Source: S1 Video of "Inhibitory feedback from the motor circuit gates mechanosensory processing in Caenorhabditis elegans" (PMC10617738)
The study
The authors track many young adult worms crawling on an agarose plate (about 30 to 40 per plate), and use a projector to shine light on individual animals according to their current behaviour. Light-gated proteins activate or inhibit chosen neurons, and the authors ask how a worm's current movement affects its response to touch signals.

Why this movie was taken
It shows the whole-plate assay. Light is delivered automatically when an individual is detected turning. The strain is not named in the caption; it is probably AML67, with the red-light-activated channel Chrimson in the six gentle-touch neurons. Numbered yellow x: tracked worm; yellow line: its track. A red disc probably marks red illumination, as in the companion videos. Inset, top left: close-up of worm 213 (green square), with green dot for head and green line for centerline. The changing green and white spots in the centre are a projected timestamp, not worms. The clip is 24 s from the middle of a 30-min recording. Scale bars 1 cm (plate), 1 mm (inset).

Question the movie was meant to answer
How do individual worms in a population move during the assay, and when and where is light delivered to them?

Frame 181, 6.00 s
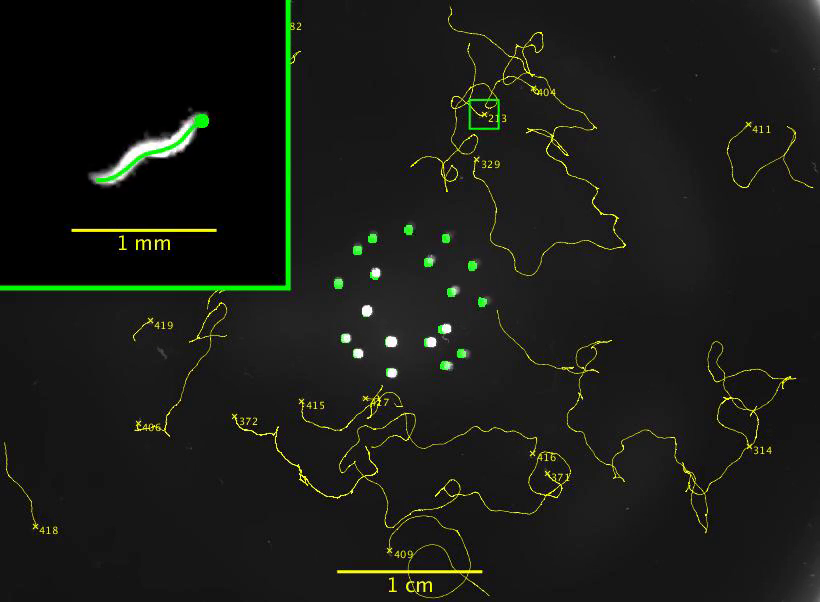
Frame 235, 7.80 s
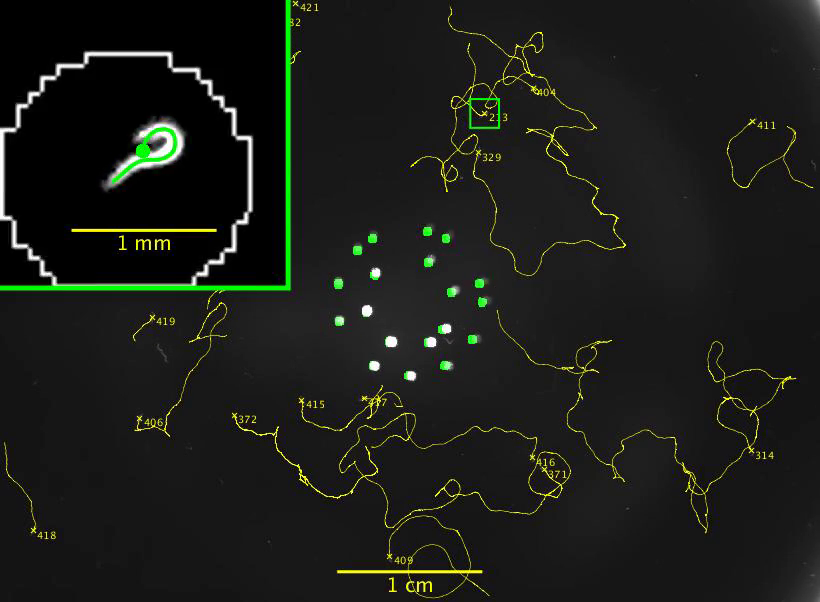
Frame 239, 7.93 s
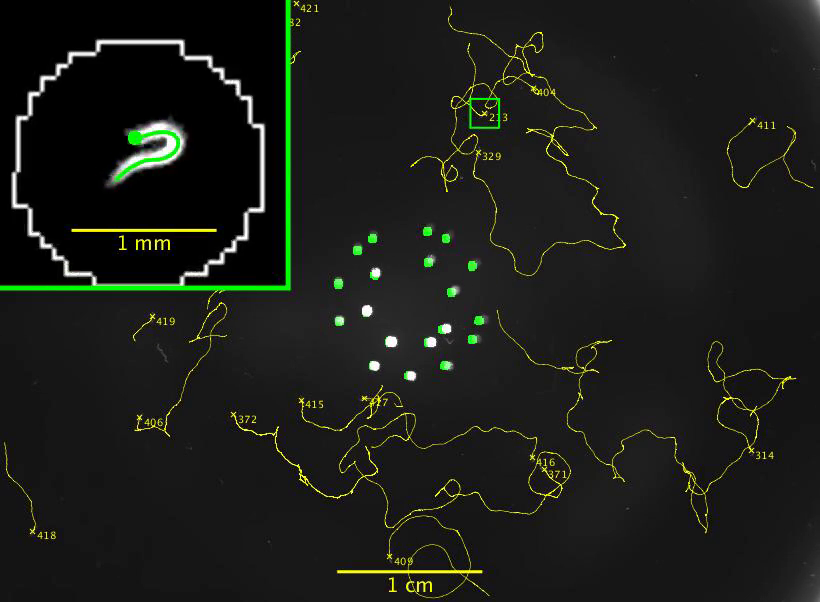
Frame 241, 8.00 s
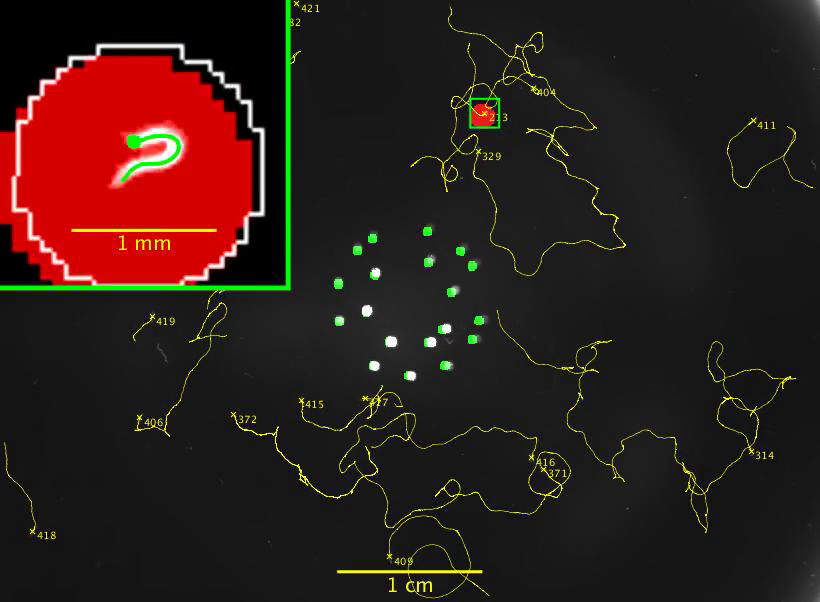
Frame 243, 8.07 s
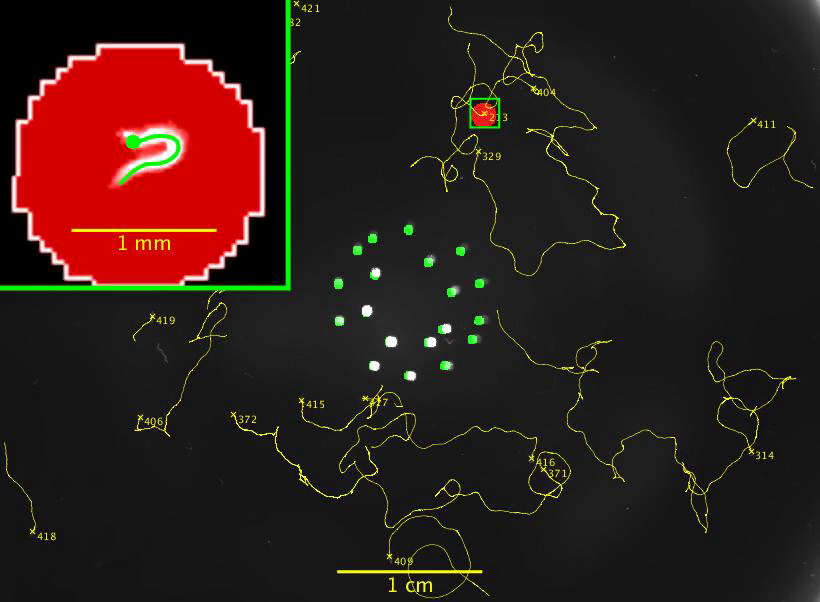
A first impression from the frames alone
Worm 213's omega-like turn is almost fully undone by a slow opposite curve within about 10 s. The frames show the tail-to-head axis pointing along one heading at 5.5 s. The hook rotates it roughly 130° counter-clockwise by about 10.2 s. Every later net axis change to 18 s is clockwise, so by 18.13 s the worm points within about 10-15° of its pre-turn heading. The notes logged the pieces (25°, 50°, 45°) separately and never added them up. Established: omega turns are normally read as reorienting the animal. Inference: a delayed counter-steer could be a sensory gradient pulling the worm back, a dorsoventral rebound after a deep turn, guidance by old grooves or tracks, or an effect of the light, since the first third of the curve lies inside the pulse. An endpoint taken at turn exit would call this a large reorientation. One taken 10 s later would call it almost none.

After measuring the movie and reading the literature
Worm's sharp turn cancelled by later ordinary curving
One worm made a sharp turn of about 125 degrees and then curved the other way until, about six to eight seconds later, it was heading roughly as before; the same worm had curved just as fast before the turn, and none of three other turning worms filmed close up returned to its old heading.

What was seen, once: worm 213 pointed at about 29 degrees, backed up briefly, threw a deep counter-clockwise hook and left it at about 153 degrees. It then crawled forward in a clockwise arc and at 16-20 s pointed at about 30 degrees again; the 18-24 s mean is 24 degrees. Chord, body tangent and plate displacement agree, so a head-tail swap is not the cause. The first reader's sum is right, apart from small wobbles.

What could not be tested: whether the arc is linked to the turn. That needs many turns, shuffled tracks and unlit controls, which these movies do not hold.

What is seen argues for ordinary curving. In the five seconds before the turn, with no light, the same worm swung 86 degrees the other way at 19 degrees per second; the later arc ran at 18 degrees per second and was less tight in space. The 'pre-turn heading' was thus about one second old. Against the mean heading of the first 5.8 s the return misses by about 40 degrees. Five older loops nearby turn 145-288 degrees, three tighter than the arc and two looser; they show that such curves occur, not how often.

In the paper's close-ups, 0 of 3 worms that completed a turn regained the old heading in the seconds shown. Two drifted opposite to the turn by 21 and 45 degrees, and one drifted with it by 38 degrees. So 3 of 4 turns, counting 213, drift opposite: too few to establish a rebound, but against my reading, as are the closeness of the return and worm 404's roughly parallel exit, judged by eye.

Light is an unlikely cause, because the arc starts over two seconds into the pulse and continues three to five seconds after it. A rebound is not what the nearest opened paper reports: after laser-evoked escapes the mean post-omega change is small and has the turn's own sign. Stored heading or a gradient cannot be excluded from one worm; memory across omega bends has been discussed for long-range movement.

The source paper scores reversals, not later heading, in the text searched and in Fig 1, S1, S2, S3 and S7.

Verdict: a true single event. Chance cancellation by ordinary curving is the best reading (about 70%, inferred). That the answer depends on when heading is read is sound, but published work already separates turn from post-turn change. What is left as new is one full cancellation in one worm.

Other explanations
1. Dorsoventral rebound after a deep turn, about 12%. For: opposite drift in 3 of 4 close-up turns including 213. Against: S5 drifts the other way; S2 and S3 drift only 21-45 deg; in Broekmans 2016 (laser-evoked escapes) the mean post-omega change (-0.12 pi) has the same sign as the omega turn (-0.90 pi). Ventral side of 213 not readable.
2. Stored heading or sensory gradient, about 9%. For: heading stays near the old one to 24 s; 404 similar by eye. Against: that heading had been held about 1 s after an 86 deg swing; 0 of 3 other close-ups return. No gradient is described in the text searched.
3. Light on touch neurons, about 5%. For: the arc starts at 10.3 s, inside the pulse (about 8.0-12.9 s). Against: it starts 2.3 s after onset, continues to 16-18 s in the dark, and unlit curving at 0-5 s is as fast. No unlit completed turn is available as control: S2 turned after its pulse and S5 had blue light.
4. Following old tracks, about 3%. Against: most of the arc crosses open agar between drawn tracks; it nears an old track late. Real grooves are not visible.
5. Head-tail flip or other tracking error, about 1%. Against: continuous head dot; axis agrees with displacement.

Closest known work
Nearest: PMC5030097 (Broekmans 2016, passages opened). Splits escape reorientation into reversal (+0.13 pi), omega (-0.90 pi) and post-omega (-0.12 pi). Same: net heading depends on when it is read. Differs: their mean post-turn change is small and same-signed as the turn. Left as new: one worm in which the later arc cancelled the turn.
PMC3818405 (Peliti 2013, passages opened): gentle curving between sharp turns; heading memory about 1 min, yet direction persists tens of minutes, and stored orientation across omega bends is discussed. No seconds-scale return in passages read.
PMC11326294 (Kramer preprint, passages opened; published PMC13246447 not opened): turn angles corrected for an odor gradient, and weathervaning; not later undoing of a turn.
PMC12324552 (passages opened): persistent steering and turning states; worm presumed unaware of its heading.
PMC4653917 (abstract only): reversal-turn versus shallow curve.

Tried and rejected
- Automatic tracing of plate tracks gave 4-6.5% of 25-pixel windows turning 120 deg or more, but missed visible loops and counted cusps, so it failed its own control and is not used as a base rate. The five guided loops show that such curving occurs, not how often; they were chosen for being curved.
- Traced plate line gives 43 deg/mm for the counter-curve and 56 for the pre-turn curve, lower than the frame-by-frame path, because the counter-curve trace ran on into the straight part and the pre-turn trace was smoothed and trimmed. I use a check and no longer say all old loops are as tight.
- Chords of S2-S6 in a check were noisy; body-mask axes replaced them for S2, S3, S5. This changed S2 from 'flat' to a small opposite drift.
- Worm 418's lit turn has no close-up.
- Literature searches for post-omega counter-curving found nothing closer.

